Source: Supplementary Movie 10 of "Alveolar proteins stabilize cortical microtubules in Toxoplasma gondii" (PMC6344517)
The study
The authors ask what GAPM proteins, membrane proteins of the flattened vesicles (alveoli) beneath the parasite's plasma membrane, do in this single-celled parasite. They tag GAPM1a with an auxin-inducible degron (AID), so that adding the plant hormone auxin (IAA) targets the protein for degradation.

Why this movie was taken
It is the treated half of a pair; the other movie shows untreated parasites. Living tachyzoites grow together in a vacuole inside a host cell (human foreskin fibroblasts are the culture host). They express GAPM1a-AID fused to mNeonGreen (green) and tubulin, mTagRFP-T_TubA1 (magenta). IAA was added and imaging started immediately, at 37 °C, with one frame every 7 min; the printed clock runs from 0 to 154 min. Left panel: merged fluorescence. Right panel: what appears to be a transmitted-light view of the same field. Scale bar 5 µm. The supplement and main text disagree on which part of Figure 5 this movie belongs to.

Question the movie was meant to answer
After IAA is added, do the two fluorescent signals, the shape of the parasites or their arrangement in the vacuole change, and if so when and where?

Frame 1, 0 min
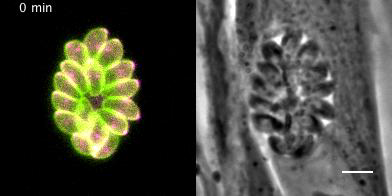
These Toxoplasma tachyzoites have divided repeatedly inside one vacuole in a host cell and still form a rosette, with about sixteen parasites in view. Their narrower apical ends point outward, and their basal ends converge on a small central gap, probably at the residual body that typically links sister parasites.

Each parasite's shape depends on its pellicle: the plasma membrane, the flattened alveoli beneath it, and a protein network on their inner side. From other work, 22 subpellicular microtubules run from the apical polar ring along about two-thirds of the body, and GAPMs are thought to couple the alveoli to this cytoskeleton. Degrading GAPM1a tests whether an established cell still needs that coupling to keep its microtubules and elongated form.

At the moment of IAA addition, the system looks intact. GAPM1a outlines every parasite. Tubulin overlaps it along the outer flanks and marks several apical tips, probably the conoids, while the basal flanks carry mostly GAPM1a, as expected if the microtubules stop short of the rear. Tubulin spots inside many cells may be spindle or centriole structures, or early daughter buds; this frame cannot distinguish them. The transmitted-light view shows the same plump, tapered cells radially packed within the host cell, giving the baseline for any later change.

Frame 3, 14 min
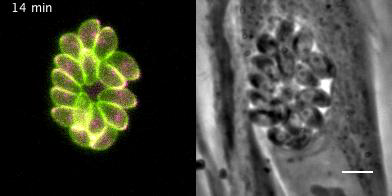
The parasites keep their microtubules and tapered form through the first 14 minutes of IAA, while part of the rosette rearranges. GAPM1a still outlines every cell, and tubulin still follows the apical flanks and marks the tips. Both signals weaken. Tubulin's dip has a match in the untreated movie as imaging starts, so it is probably bleaching or an imaging effect. GAPM1a falls by about a fifth, against about 6% without IAA, so its degradation has probably begun. That is plausible because another AID-tagged protein in Toxoplasma was depleted within 15 minutes of auxin (PMC5414004).

The clearest change comes after 7 min, when two neighbouring parasites on one flank leave their side-by-side radial positions. One now lies farther out and looks broader, while the other sits tucked against its inner side, and a bright gap opens beside them in transmitted light. Tilting or sliding within the vacuole, active or passive, would explain this. Since the other cells hold their shape and place, the broader profile may reflect a new viewing angle rather than early cytoskeletal collapse.

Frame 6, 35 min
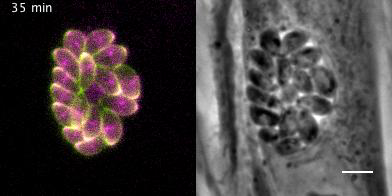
The parasites are now losing GAPM1a much faster than tubulin, as expected if the IAA-bound receptor is sending the tagged protein to the proteasome. The loss continues steadily to 35 min in all cells together. At least half of the starting GAPM1a signal is gone, whereas the untreated parasites lose only about 15% by this time, so bleaching explains little of it. The remaining GAPM1a still outlines whole cells and is already stronger at many apical ends. Tubulin's apparent gain is unreliable: it comes as a single step between 21 and 28 min, together with background outside the cells.

Tubulin still lines the apical flanks, so the microtubules have not visibly collapsed as GAPM1a falls. Most cells stay tapered but are becoming slightly plumper. Those that can be outlined are about 1.6 times as long as wide, down from 1.8 at 7 min, while untreated parasites stay near 1.9. The displaced parasite stays broad, its wide rear poor in tubulin. Parasites at one end of the rosette tilt sideways, and the large gap on the flank narrows, so the group packs more closely, whether by movement or early shape change.

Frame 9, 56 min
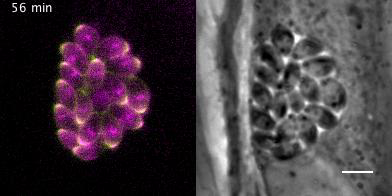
The parasites now seem to be losing their subpellicular microtubules from the rear toward the apex, and GAPM1a recedes with them. GAPM1a drops to about a quarter of its starting signal by 56 min, but not evenly. Faint outlines remain around many cells, while bright arcs persist at the apical ends, shortening from about 4 µm at 42 min to about 2 µm at 49–56 min. Tubulin's flank lines shorten from about 49 min, leaving apical caps in the same places over a diffuse cell interior. Loss of GAPM1a probably uncouples the microtubules from the alveoli, so they depolymerise or detach from their distal ends. The GAPM1a that survives at the apex may protect the microtubules there, or the apical polar ring may simply hold their bases. Diffuse tubulin would fit freed subunits, but rising background speckle means its brightness cannot be trusted. Sharp caps and crisp transmitted-light outlines make defocus a weak explanation.

Many parasites become shorter and more oval, continuing the plumping seen at 35 min, although tilting contributes in some. Apical ends still mostly face outward, and the cells remain packed together, so shape is failing before polarity or vacuole organisation.

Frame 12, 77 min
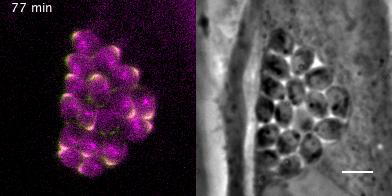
The parasites are losing their elongated form. At 63 min several are still tapered, but by 70–77 min most are short ovals or nearly round, including untilted cells, so viewing angle alone no longer explains the shape.

The last flank lines of tubulin fade early in the interval, leaving apical crescents that then change little. GAPM1a survives in these same crescents: it is nearly lost from the flanks but stays bright over almost every apical end. Tubulin spots inside the cells are as bright as the caps yet carry little GAPM1a signal, so spill-over from tubulin does not explain it. The apical GAPM1a may be out of reach of degradation and may shelter the microtubule ends, or the polar ring or conoid may anchor both. The crescents now curve over blunter ends. Without long microtubules coupled to the alveoli, the pellicle probably relaxes toward a sphere under membrane tension and internal pressure.

Faint GAPM1a patches also persist near the rosette centre. A small round body there holds diffuse tubulin without a GAPM1a outline, probably the residual body.

The rounded cells touch over smaller areas, opening gaps at their junctions, and the group lengthens modestly along the host cell's edge. The host also shifts, so this is not necessarily parasite movement.

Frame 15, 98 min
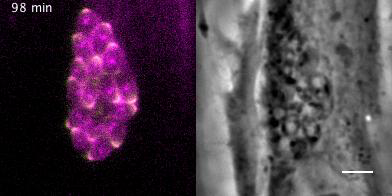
The parasites stay rounded and intact while their vacuole is squeezed into a narrower, spindle-like group. It loses about a quarter of its width, mostly between 84 and 91 min, with little gain in length. The host cell narrows alongside it, its borders moving inward on both sides of the vacuole by roughly 1–1.5 µm each, so host contraction or retraction is a likely cause; soft parasites lacking microtubule support would give way and overlap in depth more easily. At 84 min a central gap opens around a small round body, probably the residual body, and closes again as the cells crowd together.

Each parasite that can be followed keeps one apical cap containing both tubulin and GAPM1a, and neighbours largely keep their order, so apical identity outlasts cell form. Cap GAPM1a dims by about a fifth but the arcs do not shorten measurably, which argues against continued erosion. GAPM1a's central patches fade further.

Transmitted light turns mottled and loses the cell outlines. Lysis is unlikely, because tubulin remains confined to distinct bodies; defocus and overlapping cells explain it better, so shape can now be judged only roughly. Background in the tubulin channel also climbs across the host, so interior brightness is a poor guide to free tubulin.

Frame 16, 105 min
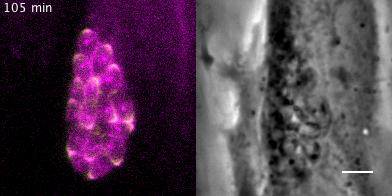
The parasites have settled into their rounded state: apical caps, cell order and the spindle-like group all persist, while the squeezing that narrowed the vacuole has nearly stopped. The vacuole shifts by about 3 µm along the host's long axis with its cap pattern preserved. Landmarks in and around the host move the same way, so host movement or stage drift explains this better than parasite motility.

Tubulin still curves over the blunt apical ends, and in several cells near the narrow end of the group the arcs are as broad as before or broader. GAPM1a remains in the same apical arcs, no shorter or dimmer than at 98 min. These frames favour a stable apical remnant containing both proteins over continued erosion. Diffuse tubulin looks brighter, but so does the host background. Elsewhere GAPM1a shows only faint outlines and central traces, with no sign that it is returning to the flanks.

Rounded outlines are somewhat clearer in transmitted light on one side of the vacuole, which supports intact, deformed cells rather than lysis.

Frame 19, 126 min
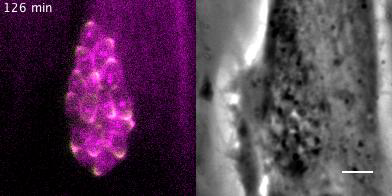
The parasites hold their rounded state for another 21 minutes. Every cap that can be followed keeps its place relative to its neighbours, and those at the wider end of the group remain distinct arcs at 126 min. Tubulin and GAPM1a persist together in these caps, which strengthens the case for a stable apical remnant, probably microtubule stubs or conoid tubulin under alveoli that have kept some GAPM1a. The cells show no return of flank microtubules or elongated form. GAPM1a does not reappear along the flanks, so any new synthesis is not visibly outpacing degradation there.

The vacuole's width barely changes, so the earlier squeezing has stopped. It shifts almost 3 µm along the host by 112 min and mostly returns by 119 min, moving as a block with host landmarks, which fits drift rather than motility.

Internal tubulin spots persist without resolving into clear paired daughter buds. Transmitted light turns more mottled, yet the tubulin-filled bodies stay distinct, again arguing against widespread lysis. Along the host's edge, what appears to be a slender neighbouring cell withdraws from beside the narrow end of the vacuole, leaving bright-edged space and fine strands, probably retraction fibres.

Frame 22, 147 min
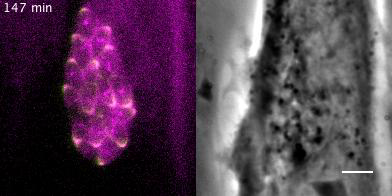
The parasites have reached a lasting deformed state: no cap that can be followed is lost, flank microtubules and tapered form do not return, and the group keeps roughly its length and width. Between 140 and 147 min the vacuole shifts just under 2 µm along the host with its cap pattern intact. Host granules make the same shift, so again there is no sign of motility.

Tubulin inside the bodies looks weaker by 147 min while the caps stay distinct. Bleaching or focus could cause this, but it suits a stable apical pool more than continued depolymerisation of the stubs. GAPM1a remains in the same apical arcs without spreading back along the flanks. Its slight offset outward from tubulin may reflect channel misalignment, but the arcs themselves are too strong for that.

The livelier system is now the slender neighbouring cell beside the host. Its border forms knobs resembling blebs at 133 min, then smooths by 147 min as a bulge moves along the host's edge toward the wide end of the vacuole. This looks like a retracting or migrating cell drawing in its body. The parasites do not change shape with it.

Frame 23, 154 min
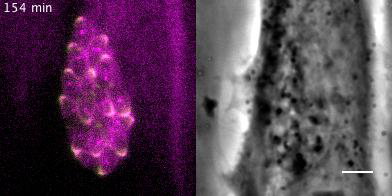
The parasites end the movie as they were after rounding: intact, still grouped and apically capped, with no flank microtubules and no return of tapered form or of GAPM1a along the flanks. All caps that can be followed keep their arrangement, and still contain both tubulin and GAPM1a. The vacuole moves about 1.6 µm along the host, and host granules make nearly the same shift, so the parasites are carried passively or the field drifts. The neighbouring cell's bulge moves farther than this, so that cell is still reshaping.

Across the movie, GAPM1a falls first while the flank microtubules still stand; both signals then recede to the apex, and rounding becomes widespread as the last flank lines vanish. This order, and the survival of tubulin arcs where GAPM1a survives, supports GAPM1a helping to maintain microtubules in established cells, though plumping overlapped the shortening. Protection by residual GAPM1a and separate anchoring at the apical complex both remain possible for the remnant. The untreated vacuole, imaged for longer, keeps its outlines, flank tubulin and elongated cells, so imaging light alone is an unlikely cause. Effects of auxin itself and parasite viability remain untested.

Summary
Toxoplasma tachyzoites hold their tapered shape with a pellicle of plasma membrane, alveoli and inner protein network, braced by microtubules that run rearward from the apex. At 0 min about sixteen parasites form a rosette, with GAPM1a around each cell and tubulin along the apical flanks. After IAA, GAPM1a falls by at least half by 35 min and to about a quarter by 56 min, faster than in untreated parasites. From about 49 min GAPM1a and flank tubulin both recede from the rear, and by 77 min they remain together in apical caps. The parasites plump as this happens, and most are short ovals or nearly round by 70–77 min. Between 84 and 98 min the vacuole narrows, probably squeezed by its narrowing host cell. From then to 154 min the parasites stay grouped and capped, with no recovery of form. The sequence suggests that established parasites need GAPM1a to keep their microtubules, and probably need those microtubules to stay elongated.

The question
Yes: both signals, shape and arrangement change. GAPM1a drops in all cells together (0 versus 35 min), then survives mainly at the apical ends. Tubulin retreats to the same ends (49–77 min), and the parasites shorten and round over the same period. Two parasites shift early (7–14 min), and the rosette becomes a narrow, spindle-like group by 98 min, though neighbours largely keep their order to 154 min. The untreated movie makes imaging light alone an unlikely cause: over 154 min its GAPM1a dims by only about a third, and flank tubulin and elongated cells (about 1.9 times as long as wide) persist. Cause is still only partly shown, because auxin was not tested on parasites without the degron, brightness is hard to compare as host background rises, and plumping overlaps microtubule loss.

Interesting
1. Apical caps keep both tubulin and GAPM1a to 154 min. Internal tubulin spots of similar brightness carry little GAPM1a signal, so spill-over or misalignment does not explain it, and a second treated vacuole shows the same caps. GAPM1a protected from degradation may shelter microtubule stubs, or the apical complex may hold both. I am confident that both signals persist, but not of the tubulin structure or the cause. Expansion microscopy with apical-ring, conoid and GAPM1a labels, plus longer IAA, would test this.

2. The vacuole narrows by about a quarter as the host narrows from both sides, after the parasites round. The untreated vacuole lengthens without narrowing. Softened parasites may resist host forces less well. Confidence is low to moderate, since the hosts differ and tilt or focus could contribute. Three-dimensional imaging with and without host myosin inhibition would test it.

3. Two neighbours leave their radial positions by 14 min, when GAPM1a has only begun to fall and before rounding. This could be active motility or a weakened basal link at the residual body. The movement is clear, but its link to IAA is doubtful, because the untreated group also rearranges as it lengthens. Counting such shifts with and without IAA, with residual-body and motility markers, would help.

